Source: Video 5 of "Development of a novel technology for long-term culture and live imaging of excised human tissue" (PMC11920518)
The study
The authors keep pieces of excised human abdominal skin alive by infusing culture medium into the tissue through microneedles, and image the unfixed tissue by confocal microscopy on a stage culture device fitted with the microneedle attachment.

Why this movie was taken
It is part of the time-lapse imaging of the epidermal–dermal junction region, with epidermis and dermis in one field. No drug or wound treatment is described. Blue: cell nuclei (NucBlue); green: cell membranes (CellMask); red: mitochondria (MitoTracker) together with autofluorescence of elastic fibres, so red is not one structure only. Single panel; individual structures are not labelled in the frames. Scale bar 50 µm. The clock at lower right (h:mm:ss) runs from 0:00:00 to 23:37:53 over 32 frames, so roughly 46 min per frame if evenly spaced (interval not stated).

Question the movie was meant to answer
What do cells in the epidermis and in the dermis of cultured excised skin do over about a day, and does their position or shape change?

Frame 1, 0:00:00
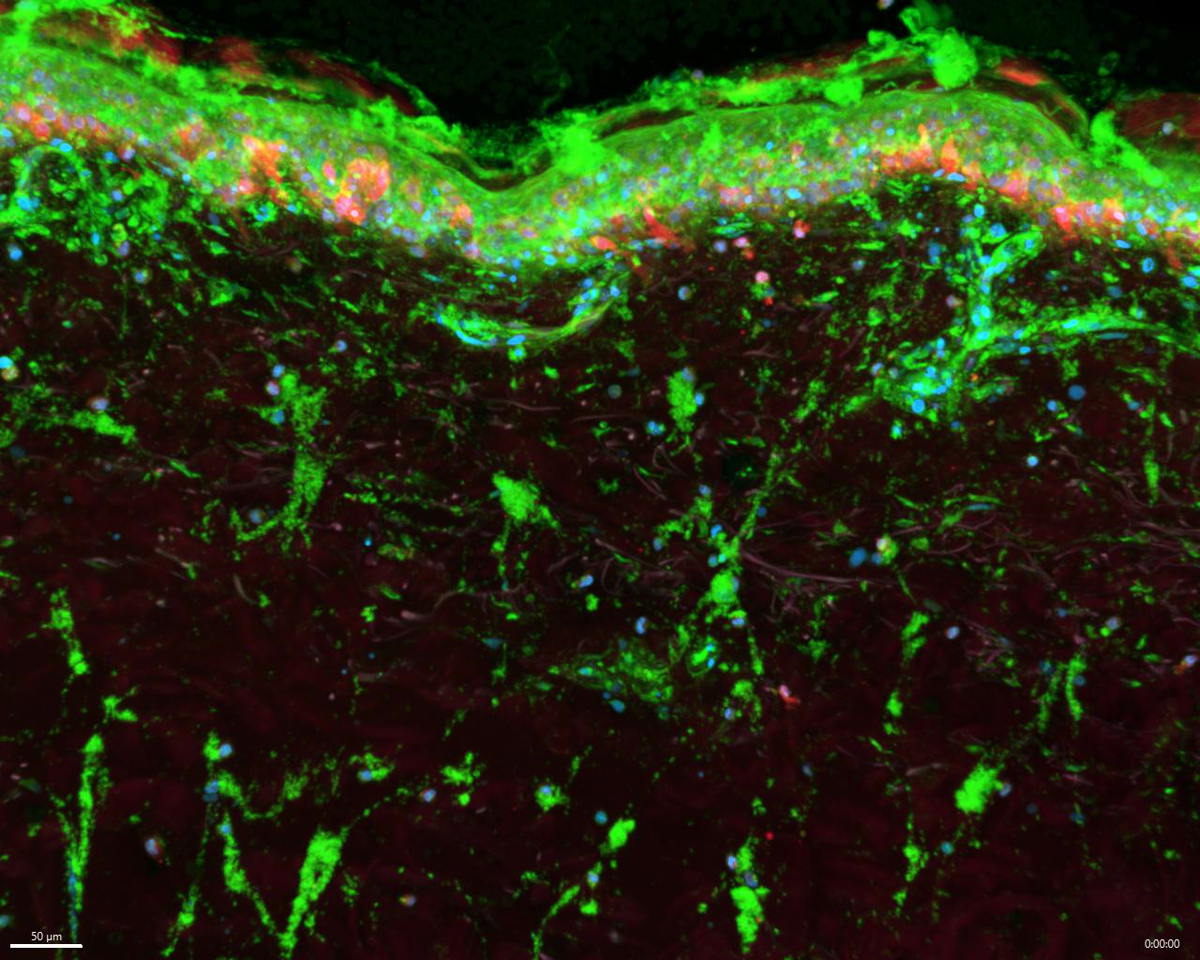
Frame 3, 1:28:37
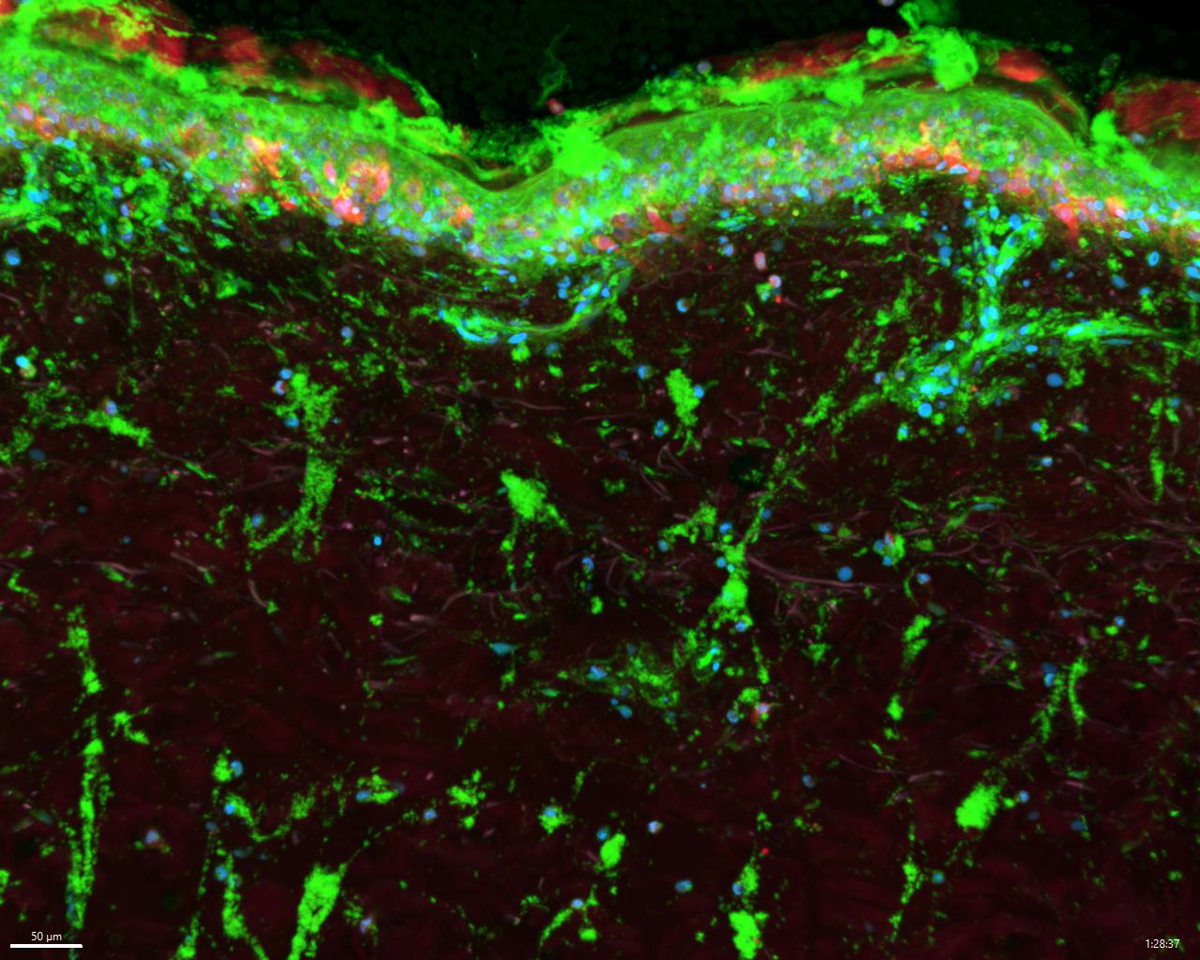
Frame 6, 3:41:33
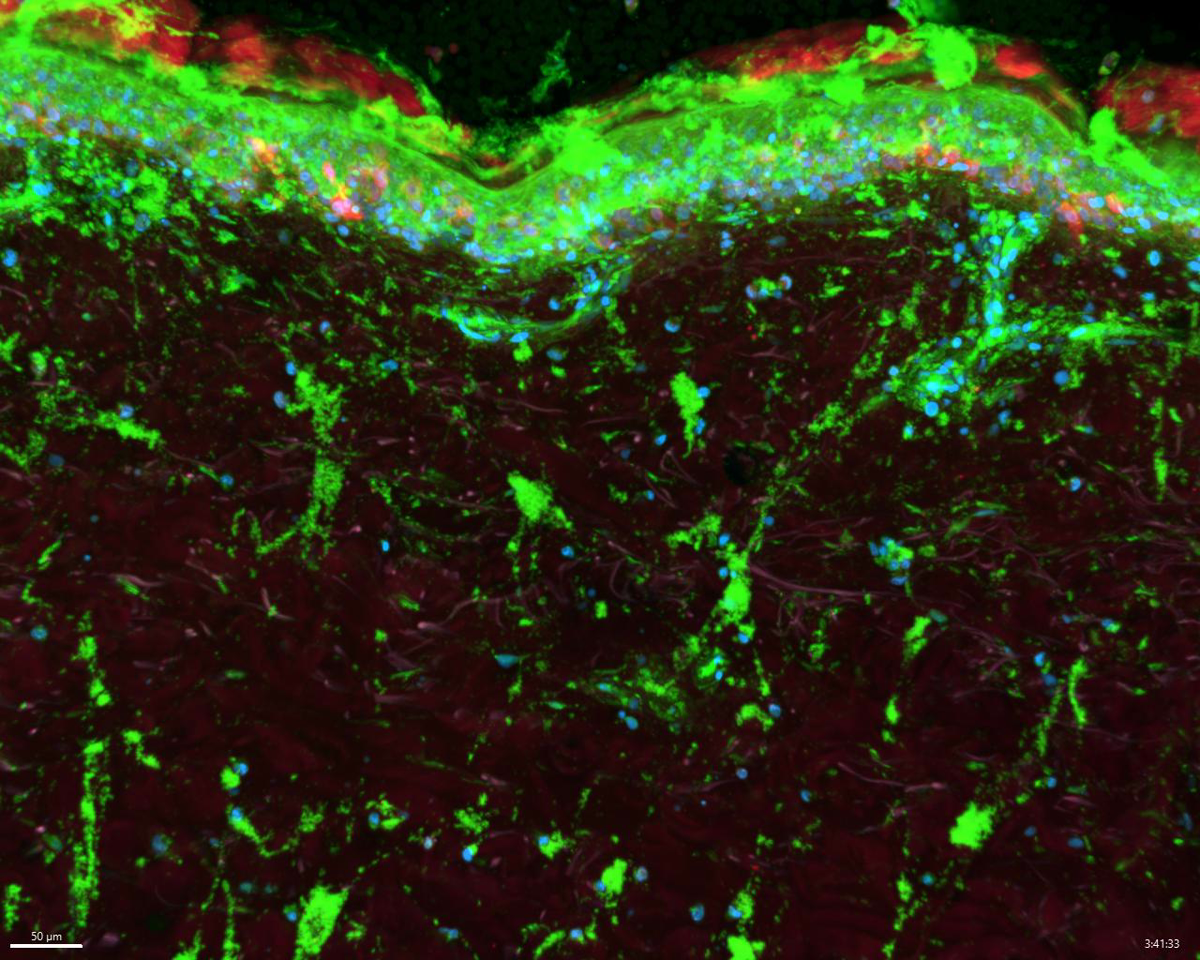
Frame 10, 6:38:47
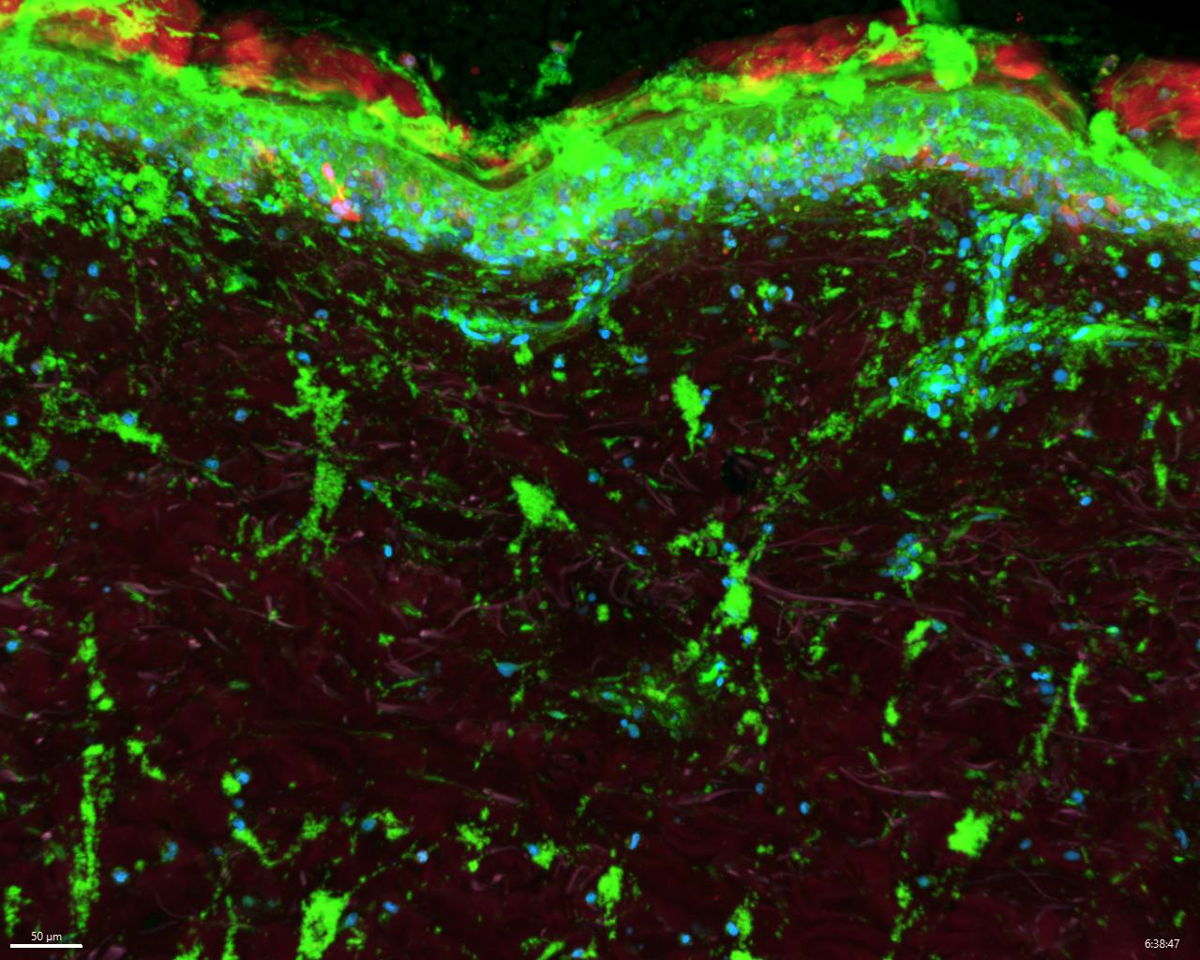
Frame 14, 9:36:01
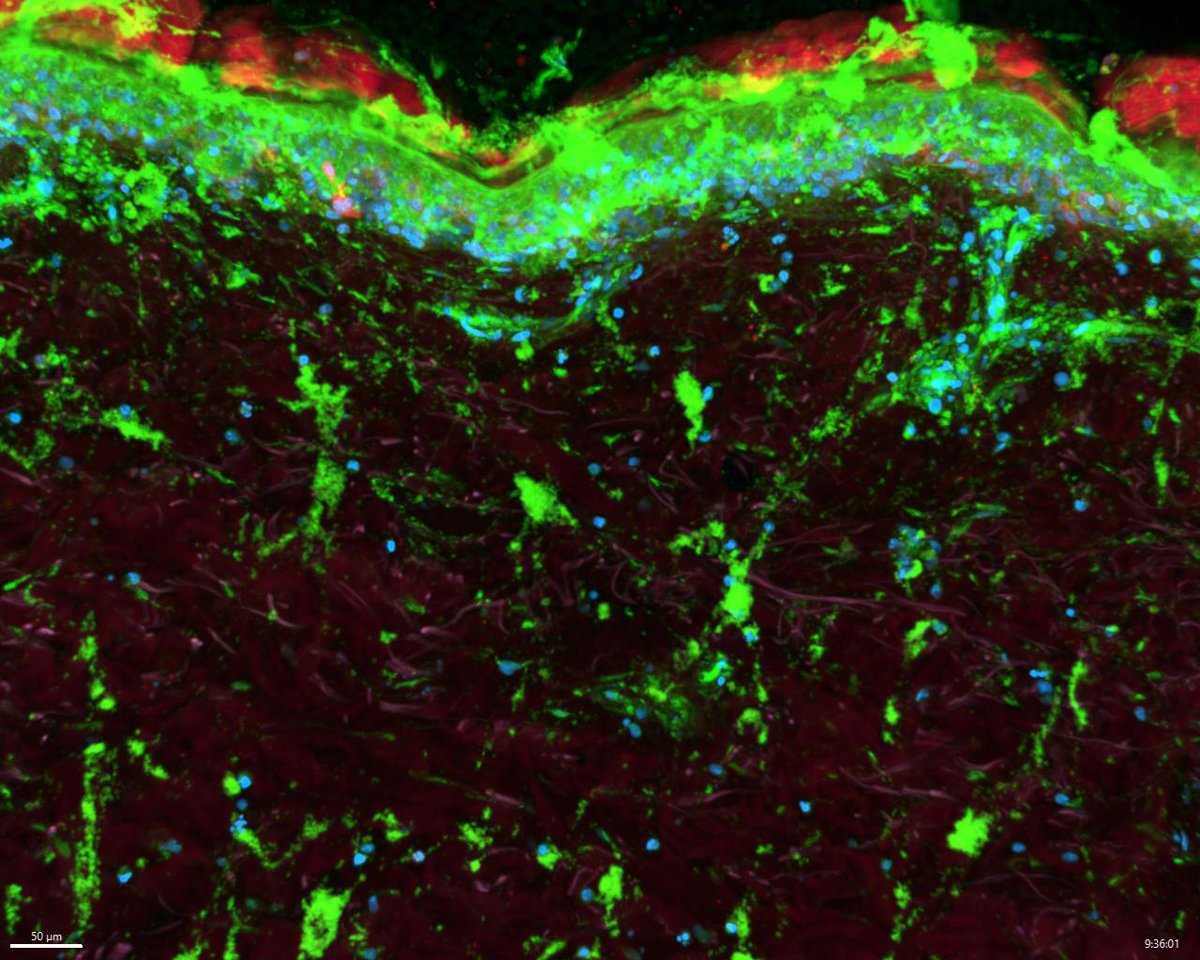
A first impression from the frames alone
Compact nuclei assemble into a rosette around one membrane-rich clump, reshuffle, and stay for the rest of the day. Seen: two or three nuclei at frame 1 become about seven by frame 6. They then tighten, loosen and change sides without leaving, while fibres close by barely move. From about frame 28 one nucleus in the group is in several bright pieces, and around frames 26-28 the interior shows more signal in the MitoTracker/autofluorescence channel. Known: skin contains resident T cells, dendritic cells and macrophages, and leukocytes can swarm or cluster at damage or at antigen-presenting cells. Inference: this could be a leukocyte cluster forming de novo in excised skin without blood recruitment, so built only from resident cells. Entry of cells into the optical plane could inflate the count.

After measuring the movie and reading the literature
Small cells seem to gather around one clump
At one spot in a piece of living human skin kept in a dish, the number of small cell nuclei in view around a membrane-rich clump rose from two to about seven in four hours and a group stayed all day, but without depth images it is not shown whether cells gathered there or came into focus.

The test this finding most needs, a z-stack showing that the cells arrived rather than came into focus, cannot be run on this single-plane-looking film. What follows concerns one site in one movie.

In living excised human skin, a membrane-rich clump in the dermis starts with two nuclei on it and has about seven around frame 6. Nuclear area at the site doubles from frame 3 to frame 8 while the surrounding annulus falls and the dermis gains a fifth. But frame 9 drops back to 1.35-fold, and measured from frame 1 the excess is weak: 1.56-fold for frames 5-8 against 1.32-fold in the dermis. Other places gain more. The nuclei are small, 6-7 um early, and rearrange at every 44-minute step. They look like motile leukocytes; that is inferred, as no marker was used.

Several parts of the first reading fail. The tissue shifts up to 11 um and the fibre pattern near the group loses its resemblance to frame 3, to 0.47 at frame 8 and 0.13 at frame 32, so the plane or the tissue changes. Later growth matches a 2.3-fold rise in nuclear signal across the dermis. Frame 2 copies frame 1. Cells cannot be followed between most frames, so 'without leaving' is not shown: the group persists, its members may change.

Checking added two things. Nuclear movement slows throughout the dermis, overlap between successive frames rising from 0.11 to 0.82, so neither early mobility nor late calm is special to the group; failing tissue, light damage or dye load could explain it, untested. And in one event, at frames 26-28, the red signal (mitochondria plus autofluorescence) flares inside the group and fades as bright nuclear pieces appear there and remain. Apoptosis of one cell is the simplest reading. Fragmented nuclei occur at two other sites, where no red flare was measured.

None of five other movies shows assembly, though few could. The paper already reports cells forming clusters and migrating around them in this movie, without counts, identity or death. Dermal leukocyte clusters are known from contact allergy, and immune-cell change without blood from organ-cultured human skin. I put real early gathering at about 50%, and focus or dye effects as main cause at about 50%. A z-stack with CD3, CD14/CD163 and HLA-DR labels at short intervals would settle it.

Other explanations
1. A group already there comes into focus. For: fibre correlation with frame 3 falls to 0.47 by f8 and 0.13 by f32; dermal nuclear signal climbs all day. Against: step-to-step fibre correlation is 0.80-0.89 in f3-8 and the clump is already in view. About 35% as main cause.
2. Rising NucBlue signal makes dim nuclei detectable. For: dermis x2.26 over the movie and x1.32 by f5-8. Against: the annulus does not rise. About 15% as main cause early; likely contributor late.
3. Leukocytes leaving or surrounding a capillary cut end-on, not drawn to a target. For: a membrane strand runs from the clump. Against: no lumen resolved. About 30%; compatible with net arrival.
4. Cell division. No mitotic figures seen; 2 to 7 in about 4 h is too fast. Under 3%.
5. Broken nucleus is a multilobed granulocyte, swallowed debris, or a dying cell entering the plane: no bright nucleus was there before (blue maximum about 76). About 30% together.

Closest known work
Nearest opened: PMC11920518 (source): same movie, reports cells forming clusters and migrating around them. Left as new: count and time course at one site, tissue-wide slowing, and one red flare followed by nuclear break-up.
PMC8515907 (passages opened): dermal T cell-macrophage-dendritic cell clusters in contact hypersensitivity, mice and patch-test patients, transient and near small venules; cites Natsuaki 2014 (not opened). Same: mixed mononuclear groups in dermis. Differs: allergen, perfused skin, marker-stained.
PMC6977738 (passages opened): organ-cultured human skin without blood; more CD68+ macrophages after substance P, often touching CD34+ cells. Differs: no live clustering.
PMC9038224 (abstract only): neutrophil swarming review. PMC6440485 (abstract only): mouse dendritic/T cell clustering inside lymphatic capillaries.
No live film of leukocyte cluster assembly in excised human skin found in 8 searches; the index is partial.

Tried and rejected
A strict peak detector gave erratic counts in overlapping nuclei (2 to 6); replaced by nuclear area and a low-threshold count. Its ranking put the cluster on top only with a centre chosen afterwards; the area test gave 98.8-99.4th percentile with higher gains elsewhere. Those places, (265,785) and (390,851), show 2-3 nuclei and fragmenting ones, and (1020,660) about 3 nuclei, not rosettes; drift there was corrected with values measured near the rosette, so their gains are rough. Late stasis special to the group: rejected. Early reshuffling special to the group: not supported, nuclei elsewhere overlap little too. Saturation: at most 0.3% of pixels.

